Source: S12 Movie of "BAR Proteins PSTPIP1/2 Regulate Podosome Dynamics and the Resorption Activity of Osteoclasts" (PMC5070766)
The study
Osteoclasts are multinucleated bone-digesting cells. On bone-like surfaces they pack F-actin-rich podosomes into sealing zones. The authors deplete the membrane-scaffolding proteins PSTPIP1 and PSTPIP2, and candidate partner proteins, from cultured osteoclasts and test what this does to podosomes, sealing zones and resorption.

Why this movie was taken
It belongs to a set with one control (S11) and two depletions, SHIP1 (this movie) and SHIP2 (S13). SHIP1 is a PI(3,4,5)P3 5-phosphatase. Mouse RAW264.7-derived osteoclasts were treated with siRNA against SHIP1, plated on hydroxyapatite-coated osteological discs, and infected 24 h later with an adenovirus encoding the mRFP-tagged actin-binding domain of ezrin, which labels F-actin (the Results text says GFP-tagged; the captions say mRFP). They were filmed about 32 h after that. Single greyscale panel, brighter meaning more probe; the paper uses it to show sealing zones. Wide-field fluorescence, 1 frame per min, 100 ms exposure, 30 frames, about 30 min. No clock or scale bar in the frames.

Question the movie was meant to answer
How do the shape, size and position of sealing zones behave over time in an osteoclast depleted of SHIP1?

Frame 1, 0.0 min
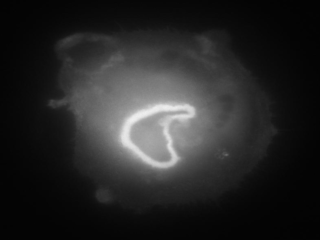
This osteoclast has sealed off a patch of the hydroxyapatite with one closed band of F-actin, reported by the ezrin actin-binding probe, well inside the margin of a broadly spread cell. Such a band is a sealing zone: densely packed podosomes, each an Arp2/3-built actin core tied to integrin αvβ3 adhesions, joined by a meshwork of actin filaments. In resorbing osteoclasts, the membrane inside the ring becomes a ruffled border that secretes acid and cathepsin K. Individual podosomes live only minutes, so the ring moves or reshapes when assembly on one flank outpaces loss on the other.

SHIP1 converts PI(3,4,5)P3 to PI(3,4)P2, so its depletion could alter the recruitment of actin regulators and thus ring turnover; one cell without its control cannot show that, nor how complete the knockdown is.

The ring is already asymmetric. Its long convex side is broad and F-actin-rich, whereas the opposite side is thin, wavy and indented, with one end drawn into a narrow fold whose two walls nearly touch. Hazy F-actin beside the indented side may be disassembling podosomes or out-of-focus cortex. I would guess that the broad side is building and the thin side is retracting or remodelling, which later frames can test. Faint ruffles and protrusions mark the cell periphery.

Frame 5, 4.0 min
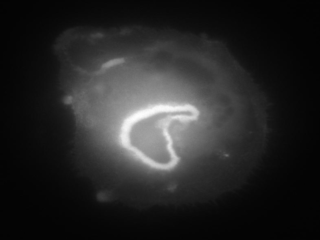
The osteoclast holds most of its sealing zone in place while adding F-actin at the tip of the narrow fold, which lengthens outward by about half a band width, mostly over the last two minutes. New podosomes are probably assembling just ahead of the tip, since a ring made of short-lived podosomes can extend at one point without the rest sliding. The convex wall leading to the end opposite the fold also edges outward, by about a fifth of a band width, while the thin, wavy flank keeps its position, so my guess that the thin side is retracting is not supported so far. F-actin at the fold's inner corner is diffuse again after a clean wall from 1 to 3 min, while neighbouring walls stay sharp, which fits local podosome turnover better than a focus change.

The periphery is livelier. A protrusion on one side shortens to a stub between 2 and 3 min, and the opposite margin draws in slightly. Ragged F-actin beside the corner lobe consolidates into a smooth bar, and by 3 min a curved strand runs from it to the lobe's edge. The bar is therefore one side of a loop around a dim patch of cytoplasm, which could be a circular ruffle, an actin wave or a podosome ring. A faint patch also appears beyond the seal.

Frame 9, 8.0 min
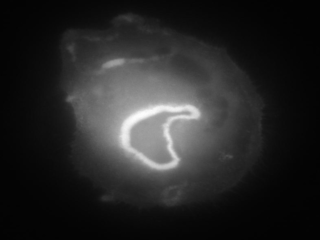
The osteoclast keeps its sealing zone nearly in place while a second F-actin loop widens through the cytoplasm beside the corner lobe. By 6 to 7 min thin strands run from both ends of the bar around a dim interior, and by 8 min the loop spans more than the long axis of the seal. Its outer arc reaches the cell edge, where the cell pushes out a new F-actin-edged lobe beside the corner lobe. Actin is probably assembling at the outer front as it clears inside, except along the bar, which stays put and keeps gaining F-actin.

The faint patch beyond the sealing zone does the same on a smaller scale: it opens into a ring by 6 min, then widens and dims. Expanding podosome rings and circular dorsal ruffles both behave this way. PI(3,4,5)P3 supports such ruffles in other cells, but linking these to SHIP1 loss would be a guess.

Around the seal, podosome gain and loss are close to balance. The fold's tip barely advances, the thin flank holds, and the convex wall leading to the end opposite the fold creeps outward only slightly. F-actin at the fold's inner corner frays at 6 min and ends as a thin wall with little haze outside it, so excess podosomes may have disassembled there.

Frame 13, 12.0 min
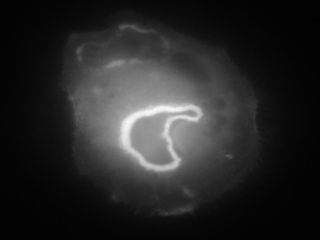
The osteoclast slowly enlarges its sealing zone on one side. The convex wall leading to the end opposite the fold moves outward by roughly a quarter of its own width in 4 min, mostly after 10 min, while the thin flank and the rest of the convex side hold position. New podosomes are probably assembling along its outer edge as inner ones are lost, since the band shifts without thickening. The fold's tip creeps outward and rounds into a small open bulb from 10 min, its walls no longer pressed together there. The thin flank gains a small inward kink by 12 min.

The small ring beyond the seal keeps widening and breaks into arcs, the outer one pushing out a bulge of the cell margin about one and a half seal-band widths deep. The second loop, near the corner lobe, has stopped widening and begins to narrow from both ends; its outer arc sharpens from 11 min while the bar dims. Spreading in the small ring and narrowing in the loop at the same time suggest that each structure is controlled locally. Expanding podosome rings, actin waves or circular dorsal ruffles could produce these rings. The margin beyond the fold draws in, leaving fine, probable retraction fibres.

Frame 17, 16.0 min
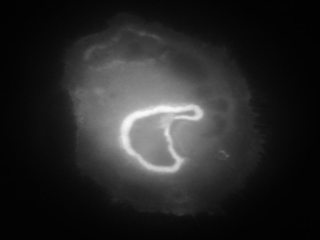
The osteoclast keeps widening its seal on one side while actin at the fold's inner corner repeatedly loosens and re-forms. The convex wall leading to the end opposite the fold advances by about another fifth of its width, and the thin flank stays where it was. At the corner, the compact wall gives way to diffuse F-actin on the sealed side at 13 to 14 min, is a clean band again at 15 min, then loosens once more by 16 min, with the haze now reaching the opposite wall. Neighbouring walls stay sharp throughout, so focus alone is an unlikely cause; local podosome disassembly and reassembly fits better. Whether this will pinch off the fold is only a guess. The inward kink noted at 12 min has gone, so it was transient, while a short spur grows outward from the end opposite the fold.

The ring arcs beyond the seal fade by 15 min. The second loop loses its bar by 13 min and goes on narrowing as its outer arc breaks up and re-forms, and the corner lobe draws in alongside it. Beyond the thin flank, a dotted F-actin cluster present since the start reopens from a speck into a tiny ring. The margin beyond the fold draws in further, baring more probable retraction fibres.

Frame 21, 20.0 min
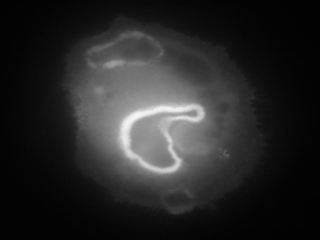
The osteoclast still edges its seal outward along the convex wall leading to the end opposite the fold, by about a sixth of its width, while the second loop near the corner lobe closes as it narrows. The loop's broken arcs join by 19 to 20 min, and its bar, lost by 13 min, rebuilds from 17 min in nearly the same place as its densest stretch. Actin is gathering in this loop rather than dispersing as in the ring beyond the seal. It may be a podosome belt, a nascent sealing zone or a circular ruffle drawing shut, and its much weaker probe signal leaves that a guess. Beyond the seal's rounded end, a faint patch opens into another ring by 18 min, at the same site as the first, and reaches a margin that still bulges there.

The fold's inner corner is compact at 17 and 19 min but diffuse at 18 and 20 min, suggesting repeated local assembly and loss. In human osteoclasts, neighbouring actin cores in the sealing zone fluctuate together, with one period near 100 s (PMC9255968), so one-minute sampling may miss part of this. The fold's lumen stays open, so pinching off gains no support. The spur disappears by 18 min, a small notch sharpens on the broad flank, and diffuse signal builds in the bay beside the thin flank.

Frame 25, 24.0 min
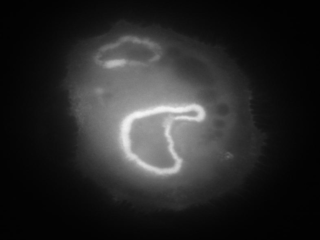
The second F-actin loop, near the corner lobe, contracts faster while its F-actin accumulates. Its outer arc and the end beside that lobe draw inward step by step, mainly from 21 to 24 min, while the bar facing the seal stays put and becomes denser. Podosomes could be lost along the loop's outer edge and replaced further in, with the bar as its most stable segment. A closing circular dorsal ruffle is at least as likely, since in other cells these rings expand, reverse and contract to a close (PMC5481797), as this loop has widened and then narrowed. The uneven, weak band still does not establish a second seal.

The main seal advances a little further along its convex wall leading to the end opposite the fold and is otherwise in place. The ring beyond the seal's rounded end fades by 22 min, again a short-lived structure, and the tiny dotted ring closes up into a compact speck by 24 min.

Diffuse F-actin at the fold's inner corner spreads into the sealed area at 21 min, re-forms a clean wall at 22 min and is loose again at 23 and 24 min. The corner ends squarer and slightly nearer the bay, so repeated turnover may be slowly reshaping it. The notch on the broad flank smooths out and haze in the bay thins.

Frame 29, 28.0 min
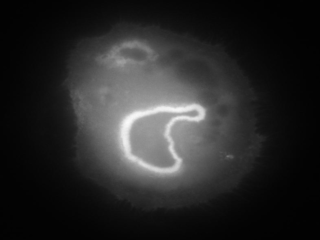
The osteoclast keeps contracting its second F-actin loop and, from 26 min, begins to take it apart, while the main sealing zone stays put. The loop's end beside the corner lobe folds into a tiny side loop by 26 to 27 min, then frays, and the dense bar shrinks and breaks up, mostly from 26 to 28 min. The remaining arc thickens around a closing lumen, but the loop's total F-actin falls after 26 min, so loss now outpaces assembly. The bar is not a lasting anchor, and the idea of a nascent seal loses support. A closing circular ruffle fits better, although the loop could still re-form.

The seal itself has stopped enlarging: the fold's tip and the convex wall leading to the end opposite the fold both hold position, so podosome gain and loss there are now near balance.

F-actin at the seal's inner corner is a continuous wall at 25 and 26 min, loosens into the sealed area at 27 min and is compact again at 28 min. Repair within a minute while neighbouring walls stay sharp again fits fast local turnover without loss of the overall ring. The corner is now rounded, so its squarer shape did not last.

Another faint ring shows near the margin at 25 min, at the site of the previous two, and is gone by 27 min. The dotted cluster stays a compact speck or short bar.

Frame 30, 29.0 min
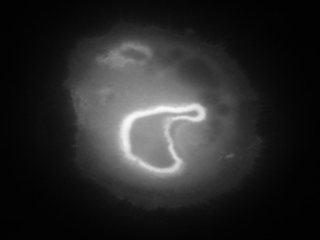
The osteoclast ends the movie with its sealing zone closed and anchored, while F-actin at the fold's inner corner loosens yet again. The wall that was compact at 28 min is now dimmer and frays into the sealed area, although the fold's tip and broad flank stay sharp. This fits another round of local podosome loss, not yet a breach. In the bay behind the corner, a faint, hazy arc follows the wall across a darker gap; it could be newly assembled actin or out-of-focus cortex.

The second loop keeps shrinking: the end away from the corner lobe loses its spur and draws in, and the bar side blurs into a diffuse patch. The loop is still outlined, now about a third of its greatest width, so its dismantling is incomplete.

Over 29 min, this cell's seal stayed closed and kept its indented outline but enlarged: the convex wall leading to the end opposite the fold moved out by about one band width and the fold's tip by more than one, both mostly before 24 min. The thin flank and the rest of the convex side hardly moved, so the seal grew on two fronts instead of migrating. Weaker actin rings came and went around it. Whether SHIP1 depletion contributes to this slow behaviour needs comparison with control cells.

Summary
In resorbing osteoclasts, a sealing zone of densely packed podosomes encloses the mineral beneath a ruffled border. Podosomes turn over within minutes, so a seal can persist while its parts are replaced. In this SHIP1-siRNA-treated cell, one closed F-actin band, reported by the ezrin probe, persists for 29 min but grows on two fronts. The convex wall leading to the end opposite the fold creeps outward by about one band width, and the fold's tip by more than one, both nearly finished by 24 min. The thin flank and the rest of the convex side hold position. The fold's inner corner loosens and re-forms throughout (most clearly at 0, 4, 13–14, 16, 18, 20–21, 23, 27 and 29 min), probably through local podosome turnover.

Weaker actin is far less stable. A small ring opens beyond the seal by 6 min, spreads, pushes out the margin and fades by 15 min; fainter rings follow at the same site at 18 and 25 min. Near the corner lobe, a loop is present from the start, widens beyond the length of the seal by 8 min, then narrows. It closes at 19–20 min, gains F-actin as it contracts and is partly dismantled after 26 min. Meanwhile the cell loses its protrusions and draws in its margin beyond the fold, without displacing the seal.

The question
The movie answers this partly. In this cell the sealing zone is persistent, closed, asymmetric and anchored on most sides. The area within the ring body, leaving out the fold, grows by about a fifth, slowly and without the seal migrating. Changes at the inner corner reverse within minutes. The second loop's weak, uneven F-actin and its widening then closing do not establish it as a sealing zone.

In the control movie of the set (S11), the one cell shown builds several rings that appear and collapse, and its largest ring opens, shifts and joins a neighbour within the movie. The SHIP2-depleted cell (S13) keeps a single seal with a steady outline whose walls fray inward and repair. These differences fit a more static seal after SHIP1 depletion, but one cell per condition, at different stages and without a knockdown measurement, cannot attribute it to SHIP1. Without a scale bar, sizes are only relative.

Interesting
1. The fold's inner corner repeatedly loosens while neighbouring walls stay sharp. Sharp bending may locally destabilise podosomes, but gently curved walls of the S13 seal fray too, so bending is not required. In crescent-shaped seals of other osteoclasts the trailing segments are the less stable ones (PMC5979552). I am fairly confident of the pattern, not the cause. Faster confocal or TIRF imaging with vinculin or integrin β3, plus an extracellular tracer, would test turnover and whether the seal leaks.

2. The second loop's dense bar peaks at 8–9 min, is lost by 13 min, is dense again in almost the same place at 24 min and breaks up by 28 min. The small rings also recur at one site. Retained adhesions or a feature of the mineral may mark such sites. Confidence is high for recurrence, low for mechanism. Two-colour actin and integrin imaging over labelled hydroxyapatite would test it.

3. The second loop widens, reverses and closes, as circular dorsal ruffles do in other cells (PMC5481797), so it may lie on the upper membrane and have no part in sealing. Confidence is moderate. Confocal sections, or TIRF with an adhesion marker, would show which membrane carries it.

